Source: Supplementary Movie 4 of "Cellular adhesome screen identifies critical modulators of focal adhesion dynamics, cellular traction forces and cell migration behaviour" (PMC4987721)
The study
The authors use siRNA to knock down adhesion- and cytoskeleton-related genes in human MCF7 breast cancer cells, and test what each gene does in cell-matrix adhesions, cell migration and traction forces.

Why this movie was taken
It belongs to a set of five live migration movies, one of mock-transfected control cells and four of cells with a single gene knocked down. By the supplement's order this one is RAC2 knockdown; RAC2 is a Rho-family GTPase. The cells are MCF7 overexpressing the IGF1 receptor (MCF7-IGF1R), which normally move little until the growth factor IGF1 is added. They sit on collagen-coated glass and were serum-starved, then given IGF1 (100 ng/ml). Imaging is differential interference contrast (DIC, grey, no fluorescent marker shown), 20x objective, single panel. The printed clock runs from 00:00 to 08:03, apparently hours:minutes, about 7 min per frame. Whether 00:00 is the moment of IGF1 addition is not stated. No scale bar; the methods give 0.64 µm per pixel for the original images.

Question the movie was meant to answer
How do cells with RAC2 knocked down behave and move under IGF1 stimulation?

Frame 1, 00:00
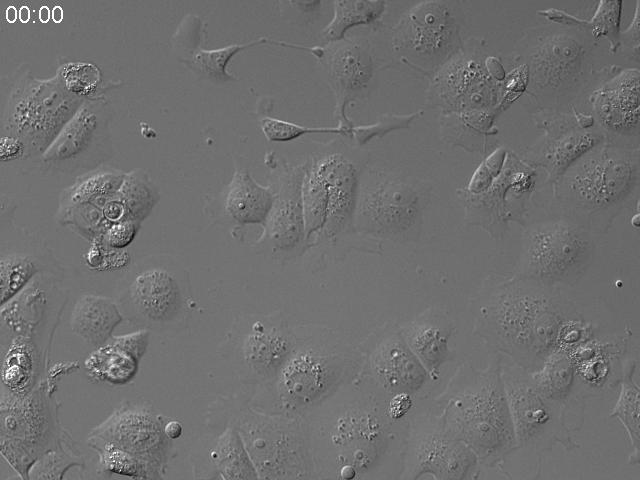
These MCF7 breast cancer cells crawl by gripping collagen through integrin adhesions, pushing out a thin actin-filled lamella at the front and pulling in the rear with myosin. E-cadherin junctions normally hold these epithelial cells in islands. In other work, activated IGF1 receptor signals through IRS proteins and PI3K to Rac GTPases, which drive branched actin assembly through WAVE and Arp2/3. Ordinary MCF7 cells neither activate Rac1 nor make lamellipodia when given IGF-I (PMC3180068), so the extra receptor is probably what lets these cells respond. RAC2 is best known from blood cells, and RAC1 usually dominates in epithelium, so the experiment asks whether losing RAC2 alters IGF1-driven movement or whether its relatives cover for it.

At this point the population is attached but sparse, with small clusters and single cells separated by open collagen. Most cells are well spread: a thicker, vesicle-rich centre around the nucleus grades into a lamella so thin that DIC barely shows its edge, so adhesion and spreading clearly persist. Many lamellae extend all around the cell, suggesting little polarity. A few cells are instead spindle-shaped with long, thin processes, perhaps tails that have not released. Compact, coarsely granular cells and fragments, some on or beside the left-hand cluster, are probably dying after transfection and starvation. One frame cannot reveal movement, or whether IGF1 has already acted.

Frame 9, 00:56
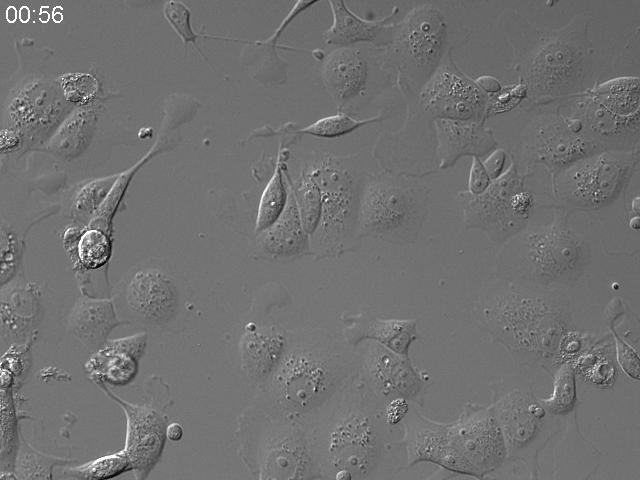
Part of the population has switched from even spreading to polarised movement. In the left-hand cluster, one cell pushes a thin fan into open collagen by 00:21. The fan keeps advancing while the body lags among its neighbours, so the cell is drawn into a taut stalk by 00:56. The front's new adhesions are evidently holding against the pull of a still-anchored rear.

Contraction is just as active. The cell at the left edge of the central cluster pulls in its lamella, its edges bowing inward between anchored corners, then rounds up by 00:35 and is a spindle again by 00:49. That recovery without division argues against mitosis; myosin pulling adhesions loose is more likely. The spindle cell above it shortens its long process, rounds and re-extends, supporting the idea of an unreleased tail.

Many broad, vesicle-rich cells barely move. In the mock-control movie, cells leave a similar spread state over the same first half hour, and most are polarised or spindle-shaped by 00:56. The burst is therefore not a RAC2 effect; a shared response to IGF1 added near the start fits best, with perhaps a smaller share of cells joining in here. Lamellipodia still form after RAC2 knockdown, probably through RAC1 or residual RAC2.

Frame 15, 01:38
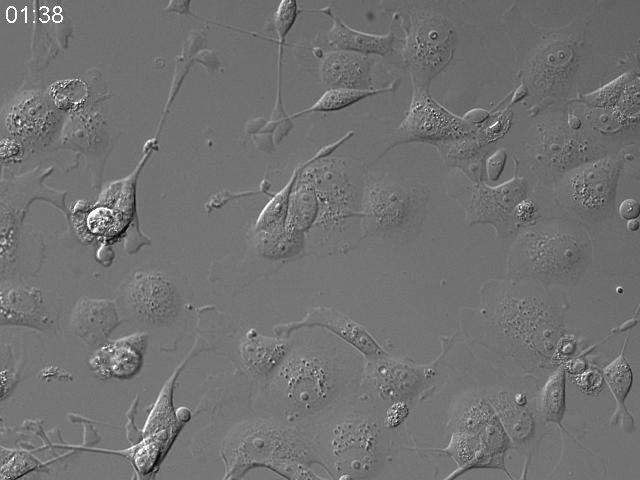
The motile cells are now better at starting fronts than at moving their bodies behind them. The left-hand cluster's leading cell pushes its fan farther out, but the stalk thins and the fan splits into lobes. Meanwhile its cell body stays back, and new protrusions emerge at the opposite end from about 01:10. Competing patches of Rac-driven actin assembly probably pull against one another, while rear adhesions hold. A cell at the top edge likewise sends a fan down on a thin process; by 01:31 it reaches the tip of the upper spindle's process, and the overlapping lobes there come from two cells meeting.

Direction is also easily reset. The lower-left cell loses its upward tail between 00:56 and 01:03, then spends about half an hour building a new fan and tapered front, while a smaller, brighter cell pressed against its base keeps a sideways process stretched taut. Such abrupt release suggests tension-driven detachment; the slower regrowth fits actin assembly and new adhesion. The central cluster's spindle extends one long process, then partly withdraws it as a branched one grows on the other side.

Broad, vesicle-rich cells remain mostly in place. Mock-control cells make similar branched, tethered shapes by 01:24, so these shapes alone do not mark RAC2 loss.

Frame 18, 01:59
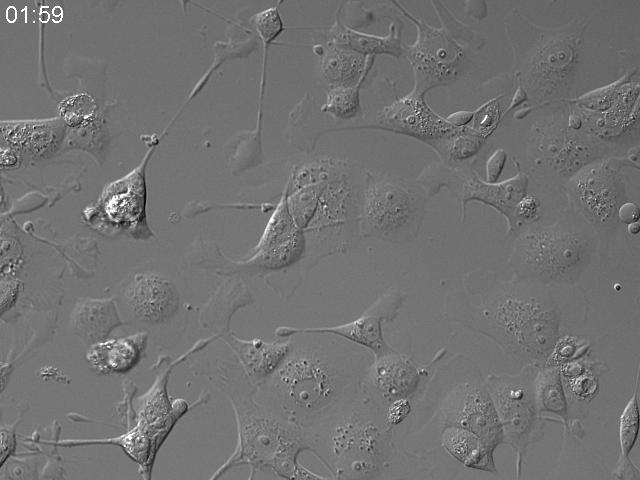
The motile cells are repolarising: old processes collapse while new fronts form elsewhere. In the central cluster, the spindle withdraws its long process by 01:45, and a fan spreads leftward through 01:59, probably from the rounder cell beneath it. The spindle below the cluster reduces its leftward lamella to a thin, knobbed tail while a fan opens upward. Loss and growth overlap on this one cell, which would fit competition for active Rac or a shared membrane supply, though neither is visible in DIC.

Traction now also moves a body: the spindle at the lower right edge leaves its neighbours and travels behind its front, trailing a thin tail. The left cluster's leading cell is instead being drawn apart. Its cytoplasm gathers into a spindle-shaped swelling just behind the fan, while the stalk between that swelling and the body thins to a thread.

A broad, vesicle-rich cell at the upper left contracts into a straight-edged strip by 01:45, so spread cells are not all passive. The upper spindle lets go of its meeting point with the top-edge cell's fan by 01:59 and draws back against the top cluster.

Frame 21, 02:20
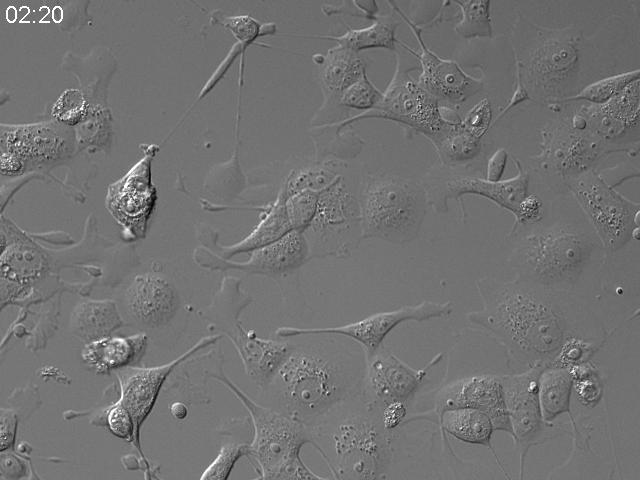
Some cells now clear the rear-release step in sudden jumps, while another is being pulled in two. The bright cell at the base of the lower-left cell keeps its sideways process taut until 02:06; by 02:13 the process has let go, and by 02:20 it is a short, knobbed stub, while the larger cell opens a sheet of lamella above it. Detachment within a single interval fits myosin tension overcoming adhesions, perhaps after calpain or FAK-Src weakened them. The lower-right spindle travels out of the field.

The left-hand cluster, now drawn into a compact clump, does not release its leading cell's stalk. A hair-thin thread still joins it to the former front, which by 02:13 lies as a spindle-shaped piece against the top-edge cell. No nucleus is visible in that piece, so the front has advanced while the body stayed behind. Other rears also hold. The spindle below the central cluster stretches its front rightward while its knobbed tail stays anchored, so its body hardly advances. The top-edge cell's downward fan edges forward on a thinning stalk.

A broad, vesicle-rich cell near the right edge narrows into a straight-edged strip, so contractility persists there too. In the central cluster, the spindle pushes a new leftward tip alongside the lower cell's fan by 02:20.

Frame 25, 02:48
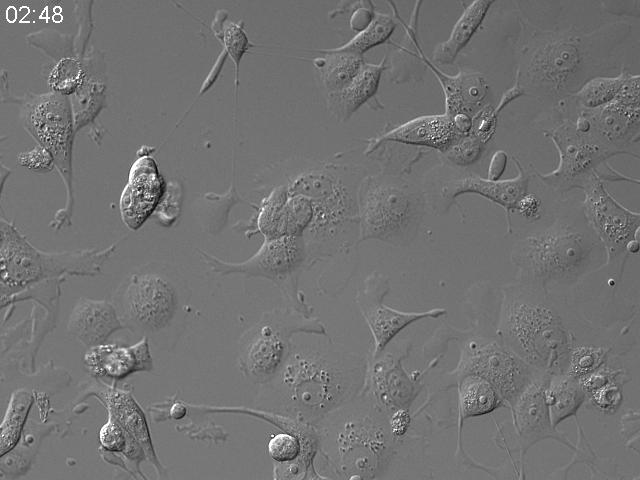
Contraction is winning over protrusion in many motile cells, and each release is followed by a new shape. The spindle below the central cluster loses its anchored tail between 02:27 and 02:34. Its body shortens to a triangle held by the rightward tip, and a thin fan opens upward. The lower-left cell's long upper process, once its new front, holds until 02:41 and is gone by 02:48. The central spindle also pulls in and rounds within that interval, leaving a ragged edge, probably retraction fibres.

Protrusion continues: the upper-left cell narrows off the left edge and sends out a branched foot downward, and the bottom cell's long process swings leftward over about 20 minutes, presumably reattaching repeatedly. Fast loss and slower regrowth again fit adhesion failure versus actin assembly.

In the top cluster, two cells separate from their neighbours, so junctions are yielding too. A smooth round cell at the bottom from 02:27 could be mitotic or merely detached; no division is visible.

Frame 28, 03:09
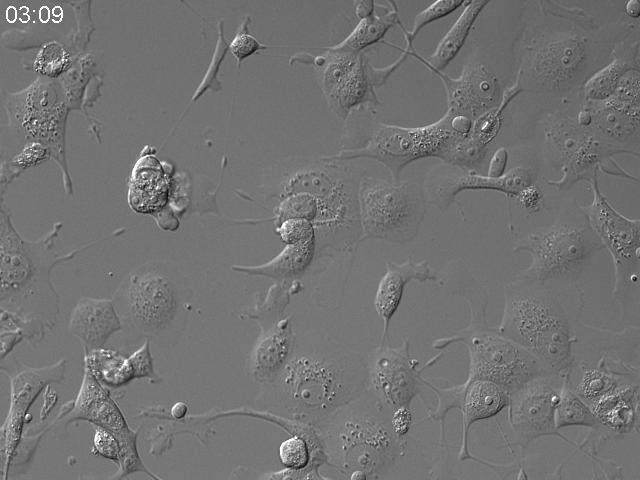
The motile cells are turning retraction into new directions of travel, and at least one now brings its body along. The spindle below the central cluster drops its rightward tip by 02:55, commits to the upward fan and moves its body after it, leaving a thin tail by 03:09. Losing the competing adhesion probably let traction act along one axis.

Fast loss with slower regrowth recurs along the lower edge of the top cluster: one cell's pointed leftward process collapses within a frame, then a broad lamella pushes out the same way over about 14 minutes. Actin assembly therefore recovers readily after retraction despite RAC2 knockdown.

Elsewhere retraction wins. The top-edge cell's long downward stalk withdraws to a thin, knobbed thread as its foot is lost and its body rounds. The left-edge cell's broad process shrinks to a narrow stub, leaving a small spindle-shaped piece isolated along its former path by 03:02. The central spindle rounds further without dividing. The bottom round cell also remains undivided, so mitosis is unproven. The bright, compact clump sprouts blebs, possibly dying.

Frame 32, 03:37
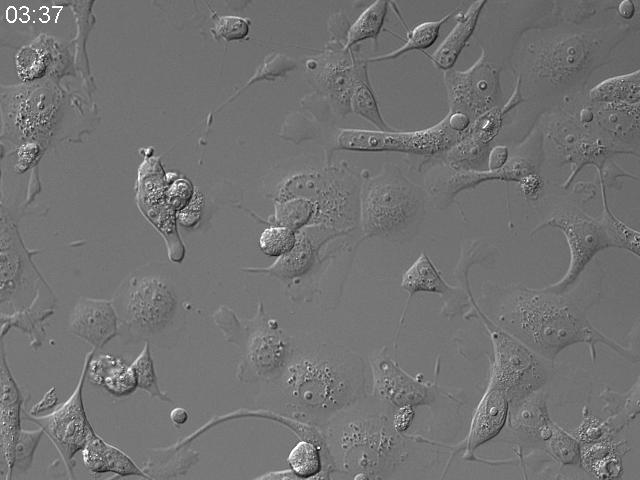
The motile cells are choosing between competing fronts. Below the central cluster, the cell carrying a bright knob pushes a ragged process up to its neighbour's by 03:23. By 03:30 that process has pulled free as a thin stalk, and by 03:37 it is only a spike, while a fan spreads to its left. The loss after touching could be contact inhibition, or simply the two fronts competing for actin assembly.

Traction is also setting shape. In the right-hand cluster, two adjoining cells lose their sideways processes and stretch into one line, still attached to each other. The broad cell above them bows inward between anchored corners, contracting against adhesions that hold.

The former front of the clump's leading cell, resting beside the top-edge cell since 02:13, opens into a small fan by 03:16 and crawls away, with a thread still running back toward the clump. No nucleus is visible, so local actin and adhesion seem to suffice for movement; the thread leaves open whether it is yet a severed cytoplast.

I called the compact clump possibly dying, but one of its cells elongates and grows a smooth, blunt lobe that persists, so that cell is probably alive.

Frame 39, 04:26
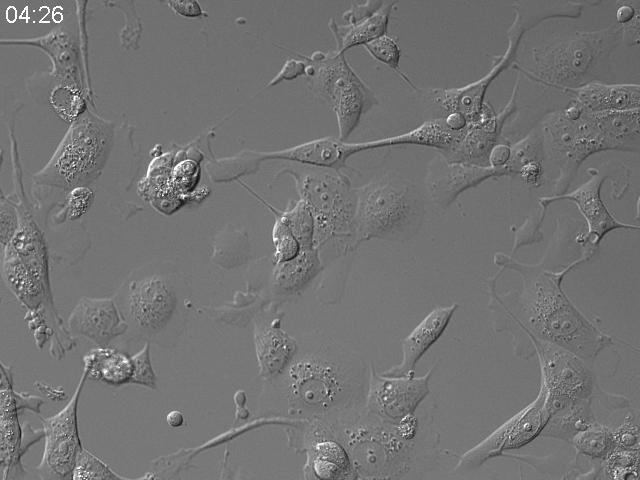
The cells now complete rearrangements that were only suggested before, including probable cell division. The bottom round cell develops a cleft by 03:51 and is two closely apposed bodies by 04:26; the rounded cell in the central cluster also appears as two by 03:58, and both then begin to lose their refractile roundness. Without visible chromosomes this is not proof, but I now favour mitosis for both over simple contraction or detachment.

The blunt, rod-like cell below the top cluster polarises leftward. Its fan advances steadily from 03:44, the nucleus follows, and its rear thins to a stalk still joined to neighbours, so traction outpaces junction release.

The cell that had moved upward from below the central cluster rounds by 03:51, then travels back to its lower neighbour, so its polarity remains unstable.

The clump's blunt lobe lengthens until 03:51 and is gone by 04:12. A flat sheet without a visible nucleus then moves away and rounds, possibly another cytoplast.

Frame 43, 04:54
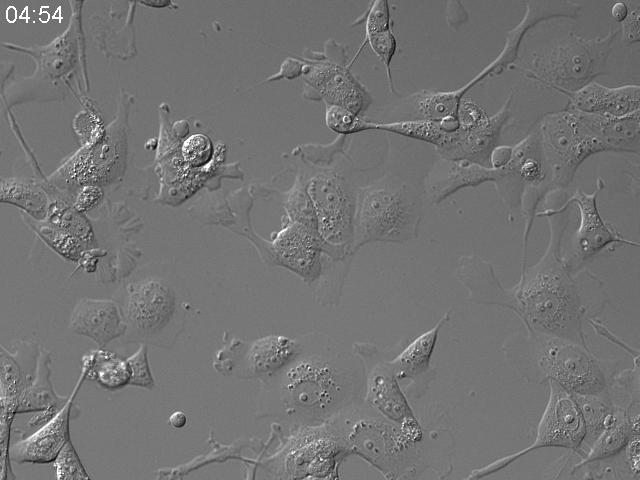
A front that gains ground can be lost at once when the rear is still tethered. The leftward-polarised cell below the top cluster extends as far as the compact clump by 04:33 and holds until 04:40. By 04:47 its front is gone and its body has rounded at the end of the stalk, pulled back toward the neighbours it never left. Retained cell-cell attachment and myosin tension probably powered the recoil once front adhesions failed; contact with the clump may have triggered it.

At the left edge, rear release instead reorients a cell: its knobbed lower end lets go by 04:40, the body shortens and swings, and a faint ribbed sheet broadens beside it, probably its lamella.

Both presumed daughter pairs flatten further, consistent with post-mitotic respreading. The clump's underlying cell spreads into a straight-edged triangle, confirming that it is alive and contractile. The supposed cytoplast now lies against a leftward process from the central cluster, so it may be a cell's protrusion after all.

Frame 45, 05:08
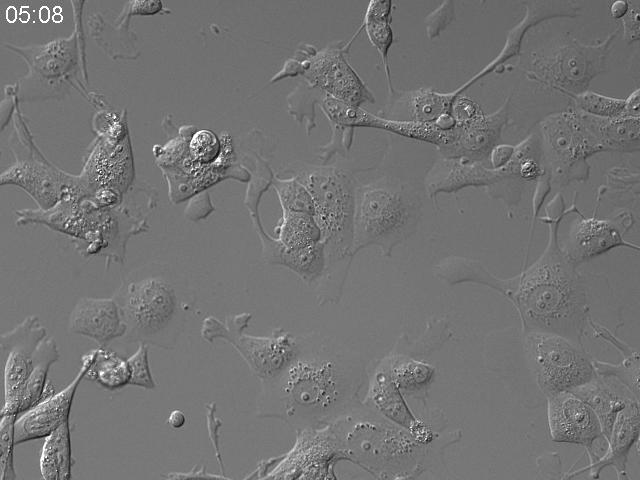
Sudden releases again break established axes, and freed cells redirect their protrusion. Within one frame, by 05:01, the bottom group's spindle loses its pointed front and draws into a rounded bean; a faint fan then spreads above it. In the right-hand cluster, the lower cell holds its long process through 05:01 but is a compact polygon by 05:08, because tension broke a few end adhesions or because the cell is starting to round up. The triangular cell above also rounds.

Fronts also trade places: the top cluster's cell narrows its downward foot while a fan grows to the left. In the lower-left group, two neighbours push fans upward side by side, perhaps guided by their shared contact.

The bottom group's leftmost cell consolidates a ruffled sheet into a two-footed process, its body tapering behind, so Rac-type protrusion remains vigorous.

The supposed cytoplast has separated from the central cluster's process and lies beneath the clump, so it was probably not that cluster's protrusion; it could be a cytoplast or the clump cell's lamella.

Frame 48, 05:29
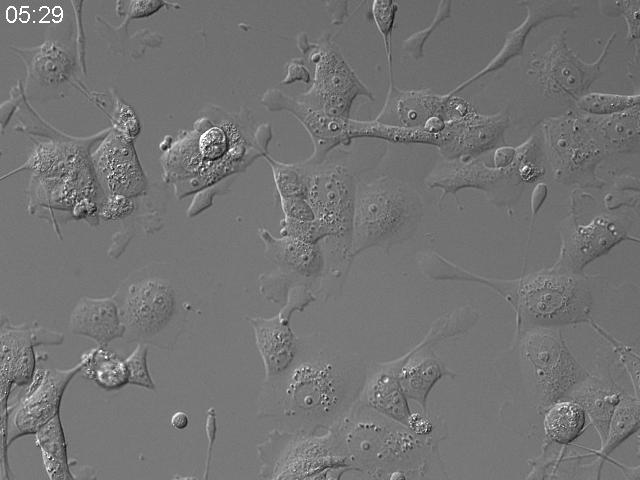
A cell in the lower right-hand cluster abandons its spread shape and probably prepares to divide. Its compact polygon tightens at 05:15, becomes a large refractile sphere by 05:22 and stays round. Mitotic rounding, through adhesion disassembly and RhoA-driven cortical tension, would fit, and the loss of its long process by 05:08 may have been the onset. No division is visible yet.

Elsewhere, cells keep exchanging fronts. The bottom group's leftmost cell loses its two-footed process between 05:15 and 05:22 and pushes upward instead, meeting the central cluster's lower lamella by 05:29. That cluster's long curved process comes free at its upper end by 05:22 and collapses to a stub by 05:29. In contrast, the bottom group's faint fan advances steadily on a lengthening process, so sustained polarised protrusion remains possible after RAC2 knockdown.

In the upper-left cluster, a cell withdraws its ruffled leftward process and squares up. The sheet beside it breaks into isolated-looking patches, probably lamella joined by links too thin for DIC.

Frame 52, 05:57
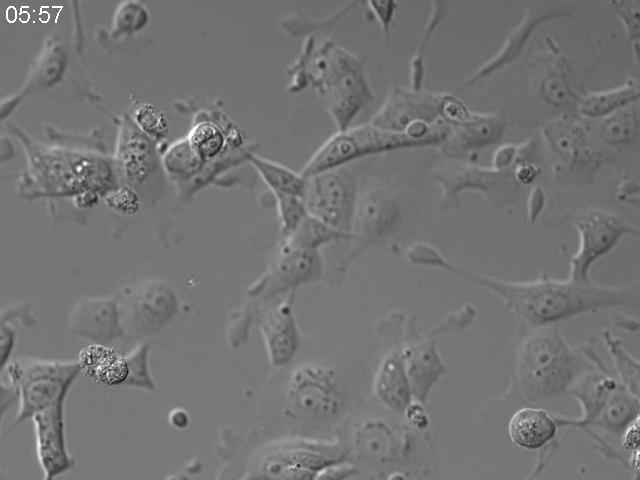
The cells are dropping one of their competing fronts and tightening along the attachment that remains. The top cluster's leftward cell narrows its fan by 05:36 and loses it by 05:43, while its downward foot reaches the central cluster and holds. Its body then straightens into a taut spindle spanning the two clusters. Next to the clump, a central-cluster cell likewise loses its small fan by 05:50 but keeps its anchored process. Contact may stabilise these attachments through cadherin, though collagen adhesion alone could hold them.

The upper-left multipointed cell also resolves into a spindle directed outward, while the bottom group's fan, which I called sustained, has stalled and shrunk.

The refractile sphere in the right-hand cluster stays round and shifts away on a tether without dividing, still compatible with mitosis. The supposed cytoplast rounds, then spreads along the clump's edge; its connection remains unresolved. At 05:57 focus has shifted, so fading lamellae and vesicles do not show retraction or loss.

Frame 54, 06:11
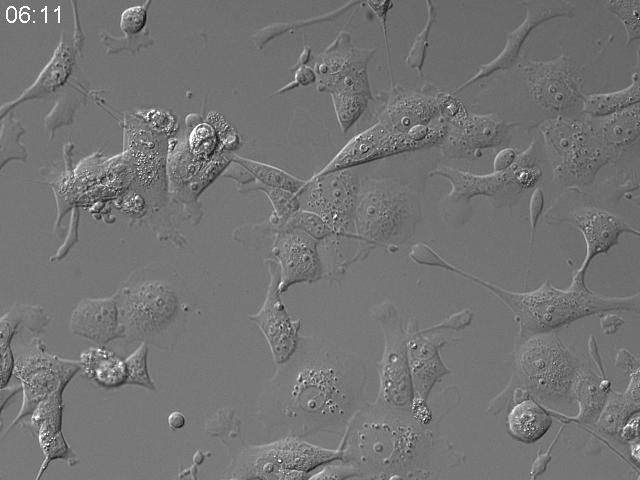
The cells again gain and lose fronts within minutes, now at points where neighbours meet. The central cluster's lower cell still holds a long process ending in a rounded foot at 06:04. By 06:11 it has snapped back to a short knob, while the cell beneath it extends a tapered process upward beside that site. Contact-triggered adhesion loss, or plain tension failure, could explain the recoil. The top multipointed cell also lets its foot part from the taut spindle below, yet that spindle keeps its anchors at both ends.

In the upper-left cluster, the vesicle-rich cell contracts into a compact body and pushes a blunt process downward that lengthens through 06:11. Protrusion and contraction thus coexist in a broad cell after RAC2 knockdown.

The right-hand sphere remains round about 50 minutes on, now with a small bulge beside it; mitosis remains plausible but unproven. With focus restored, the broad cells' vesicles and lamellae are still present, so their fading was optical.

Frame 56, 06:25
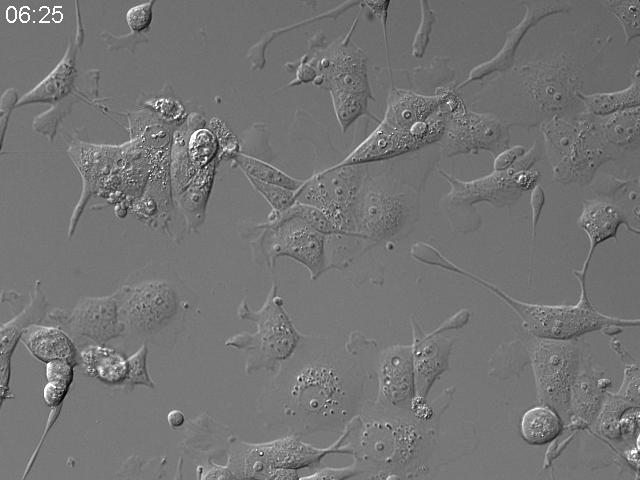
Contractile tension now reshapes whole neighbouring cells in the lower-left group. The cell there narrows by 06:18 and draws into a smooth ovoid by 06:25, losing its link to the bright granular cell. Below it, the tissue becomes two stacked, rounded bodies above a tail that stays taut. Myosin contraction after lateral adhesions fail fits this best; the paired bodies could also be a dividing cell or two cells pulling in together, since no rounding-then-cleavage sequence is resolved.

The cell under the central cluster keeps its upward process at 06:18, then separates by 06:25 and spreads small feet leftward, so release again frees protrusion elsewhere. The cluster's lower cell meanwhile draws out sharp, anchored corners.

In the upper-left cluster, the compact vesicle-rich cell flattens into a straight-edged sheet between 06:18 and 06:25. Its contraction was therefore reversible, while its blunt process shortens and tapers instead of advancing.

The right-hand sphere remains round, without its small bulge, more than an hour after rounding. Division is still unseen, so prolonged mitosis or simple detachment both remain possible.

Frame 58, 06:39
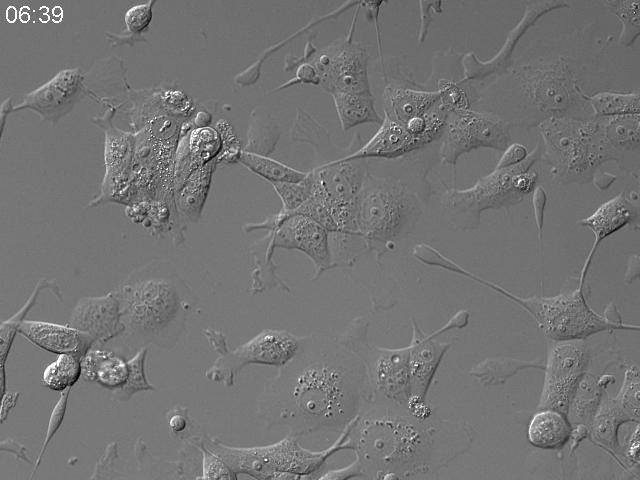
The cell under the central cluster turns its release into a polarised shape. Its upward tip is gone by 06:32, and by 06:39 its body is elongated behind a two-lobed leftward front, so losing one anchor probably let traction align along another axis. The cluster's lower cell sends a thin process down toward the vacated space by 06:32, but its end is only a ragged patch by 06:39.

In the upper-left cluster, the broad cell pulls in its left side by 06:32 as its long process shortens, then flattens again at its new, narrower width. The spindle above drops its upward tail and broad foot by 06:39, becoming compact but still anchored leftward.

In the lower-left group, the ovoid re-extends into a spindle while the two stacked bodies pack together into one lobed mass. Cytoplasm in the tail below gathers into a spindle-shaped swelling as the link to the mass narrows, as happened earlier on the left cluster's stalk. The right-hand sphere stays round and no cleavage is visible, so failed or delayed mitosis and simple detachment remain possible.

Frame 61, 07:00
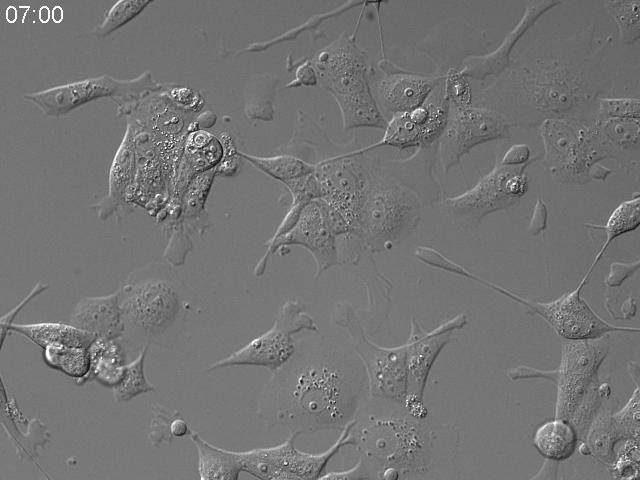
The isolated cell beneath the central cluster reverses its polarity. Its leftward front is still long and forked at 06:46, but a fan opens on the opposite side by 06:53. By 07:00 the old front has tapered to a tail. Here the new front appears before the old one is fully lost, so complete release is not always required first; a redistribution of Rac activity is a likely cause, though unseen.

The spindle spanning the top and central clusters draws its body toward the top cluster, leaving a thin, still-anchored cable. The upper-left spindle gives up its leftward anchor and elongates against its cluster, perhaps rejoining it. From that cluster's lower edge, a foot advances steadily over the interval.

In the lower-left group, the taut tail collapses by 06:53, and the mass above it again resolves into two rounded bodies. Two other pieces suggest severed cytoplasts. Near the right-hand cluster, a teardrop loses the long thread that tied it to the cells below yet persists. Between the clump and the top cluster, a flat sheet with no visible nucleus or tether crawls about half a cell width in 20 minutes. The right-hand sphere is still round.

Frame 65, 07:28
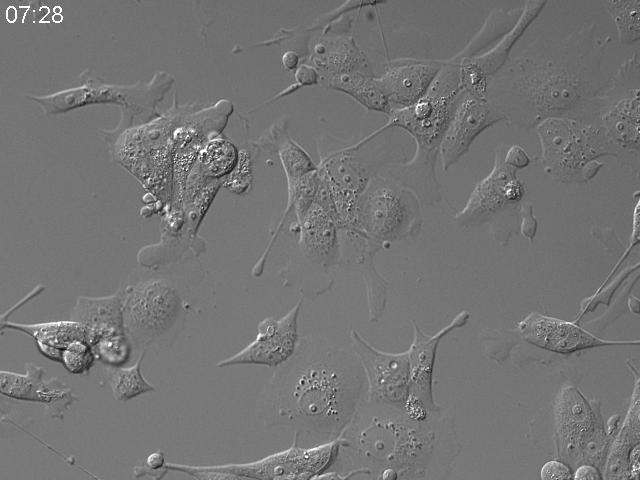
The right-hand cluster's refractile sphere finally divides. Cleavage appears by 07:07, and the two daughters lie side by side by 07:14, still rounded at 07:28. A contractile actomyosin ring presumably drove this. This settles the sphere as mitotic, about 1 h 45 min after rounding, so failed mitosis and simple detachment no longer fit; RAC2 knockdown did not prevent this division.

The cell above separates from the tissue beneath it. Its long leftward process holds through 07:07, shortens sharply by 07:14 and is gone by 07:28, leaving a compact spindle.

The upper-left cluster's lower-left corner extends a forked foot until 07:14, then tapers and retracts by 07:28. Meanwhile its lower foot broadens and a smooth lobe swells from its upper edge, perhaps pressure-driven.

The central cluster's process releases from the clump by 07:14, and a faint fan opens upward by 07:28. The isolated cell's reversed front lengthens until 07:14, then tapers and shortens, so that repolarisation was transient.

